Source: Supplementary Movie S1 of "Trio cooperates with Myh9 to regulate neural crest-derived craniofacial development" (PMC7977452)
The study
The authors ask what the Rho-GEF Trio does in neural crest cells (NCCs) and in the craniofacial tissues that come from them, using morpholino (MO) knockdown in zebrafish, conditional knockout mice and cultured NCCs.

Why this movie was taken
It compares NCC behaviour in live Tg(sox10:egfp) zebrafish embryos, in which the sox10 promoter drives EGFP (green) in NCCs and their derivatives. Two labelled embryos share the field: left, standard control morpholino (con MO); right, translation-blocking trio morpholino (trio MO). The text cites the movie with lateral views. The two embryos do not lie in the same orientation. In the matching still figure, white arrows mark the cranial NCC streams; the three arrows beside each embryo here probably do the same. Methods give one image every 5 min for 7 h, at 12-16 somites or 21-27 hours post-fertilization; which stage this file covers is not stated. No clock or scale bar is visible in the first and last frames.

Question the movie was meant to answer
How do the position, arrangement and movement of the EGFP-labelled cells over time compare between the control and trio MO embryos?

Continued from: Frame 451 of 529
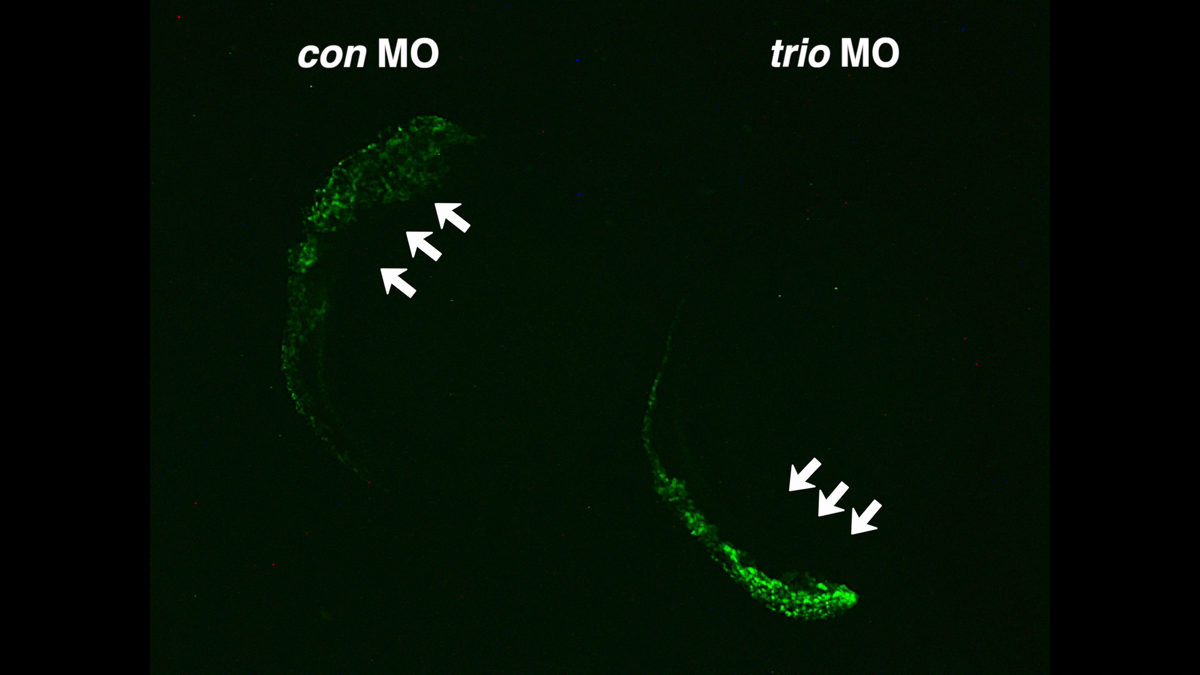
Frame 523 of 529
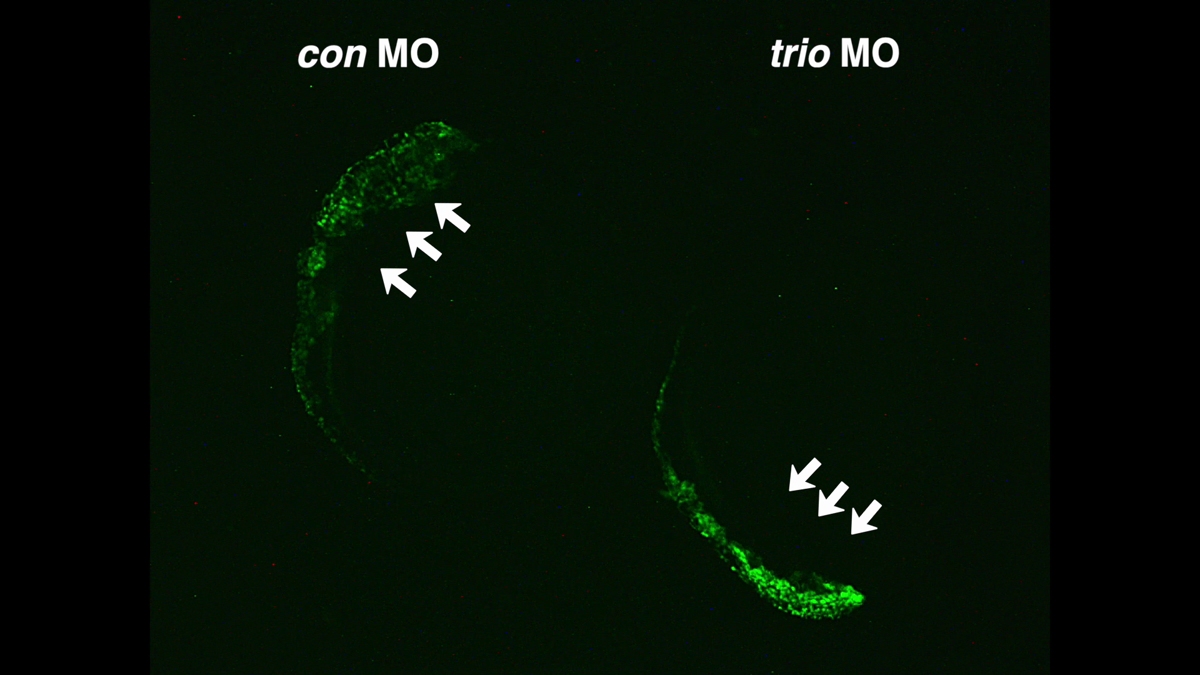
Cranial crest in both embryos is rearranging only slightly now. Heads and trunks of both shift toward the arrows by the same amount in one early step, which fits a movement of the mount or stage rather than crawling, and then stay put.

The control keeps its broad front sheet of small, separate cells, and the sheet's ventral reach is held rather than extended. The neck between it and the compact group by the rear arrow persists, so these populations remain distinct.

The morphant's front, two rear clusters and the narrowings between them all persist, so that subdivision was not a momentary focus effect. The hooked strip on the yolk side of its front holds its shape around a dark space, probably some cells lying near the unlabelled eye, but most stay crowded dorsally. Signal rises gradually in both embryos, by about a quarter in the control and a fifth in the morphant, so it need not reflect sox10 activity in either and probably includes slow refocusing.

Both patterns broadly resemble the opening frame, though the views midway through the series match it better, so that frame is more likely a mid-series still than a final one. Crest without Trio survives and moves somewhat but spreads less, consistent with impaired dispersal; delay, toxicity and orientation remain unexcluded in one embryo of each kind.

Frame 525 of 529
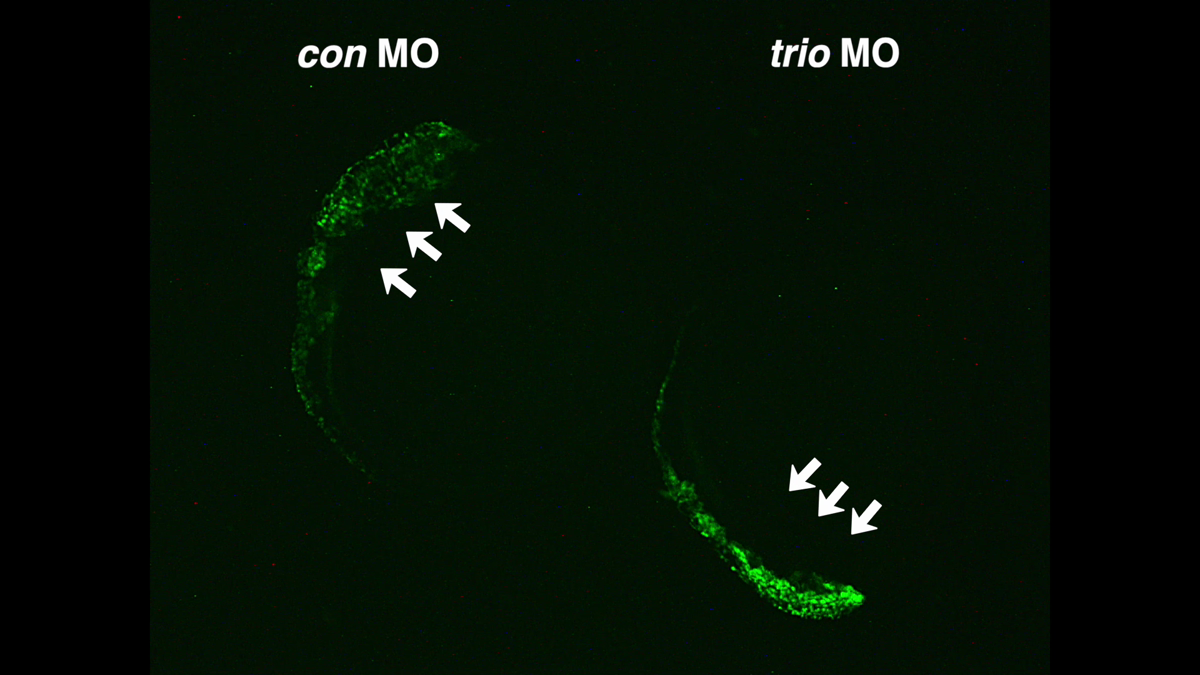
Cranial crest cells in both embryos do not visibly move or change EGFP level over this interval. The control keeps its broad front sheet of separate cells and its distinct compact group behind, while the morphant keeps its crowded dorsal band, hooked front strip and two rear clusters.

The two frames probably fall within a single imaging interval, since 7 h at one image every 5 min would give far fewer images than this file has frames. The stillness therefore cannot show that migration has ended in the control or is blocked without Trio. It adds nothing to the comparison: the morphant's crest is present and subdivided but less spread toward the yolk, which fits impaired dispersal, with delay, toxicity and differing orientation still possible.

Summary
Cranial neural crest cells loosen from the dorsal neural tube and crawl ventrally, using actin protrusion and contraction that Trio could help control by activating Rho GTPases. No clock is visible. Each image is held for nine frames, giving 58 images after the opening still. At the stated 5 min per image the series lasts about 4.75 h: frame 105 is about 0.8 h, frame 181 about 1.6 h, frame 369 about 3.3 h. A 7 h series would need about 7.4 min per image. Frame 1 is probably a still from mid-series, since it matches frames 280-297 best.

Early on, both embryos hold labelled crest in a narrow, blurred head band (frames 11-177). Once sharp (181), the control shows a sheet of separate cells reaching toward the yolk, with a compact cluster behind a neck visible since the early frames. The sheet keeps its reach to the end. In the morphant, crest also resolves into cells and subdivides, but most stays crowded dorsally, with a short hooked front strip that extends slightly (281-347).

Steps at 91, 145, 181, 280 and 451 move each embryo away from its own yolk, which best fits changed focal level or roll; those at 370 and 478 move both the same way, as a stage shift would. Between refocusing steps, both bands slowly narrow together (181-279, 371-450). The fine streaks come and go with focus.

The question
Partly answered. In the sharp views at 181, 281 and 451, the control head band is about 1.4 times as wide as the morphant's at its broadest (ratios 1.4, 1.4 and 1.35), and it extends farther toward the yolk as separate cells. Morphant crest is present, rearranges slightly and is subdivided, so spreading looks reduced rather than abolished. The difference does not clearly grow after 181, and most earlier widening came with refocusing, so the movie shows a contrast in arrangement better than a contrast in movement.

Neither embryo shows three clear, long streams at the arrows, and single cells cannot be tracked reliably, so speed and direction remain unmeasured. One embryo of each kind, differing orientation, drift, refocusing, developmental delay and morpholino toxicity prevent a firm conclusion that Trio is required. In frog, crest does need Trio to migrate, and Trio supports contact inhibition of locomotion [PMC12083869], so crowding of morphant cells would be a plausible consequence.

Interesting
1. Behind the control's compact cluster, dimmer cells form a strand curving toward the yolk around a dark oval (281-371); no matching strand is evident in the morphant. It could be the rearmost cranial stream passing behind the ear. Low confidence, because orientation and depth differ. Test by labelling the ear and hindbrain segments and imaging full z-stacks from matched views.

2. Morphant crest separates into a front group and two rear clusters (451-525), broadly as control crest divides at its neck. Regional patterning may not need Trio even if spreading does. Low to moderate confidence: one cluster could be ear. Test with egr2b and dlx2a in situ hybridization.

3. The morphant's front band widens by about a tenth while the embryo is nearly still (281-347) as the hooked strip forms. The most anterior crest may be less dependent on Trio, or knockdown incomplete. Low confidence: it could be the opposite side's crest. Test by photoconverting cells at each level and comparing with trio mutants and mRNA rescue.

The late dimming of control crest and the lengthening trunk lines are not used as biology: control signal falls by a third in the single step at 451, and the main gains in trunk signal come with refocusing.

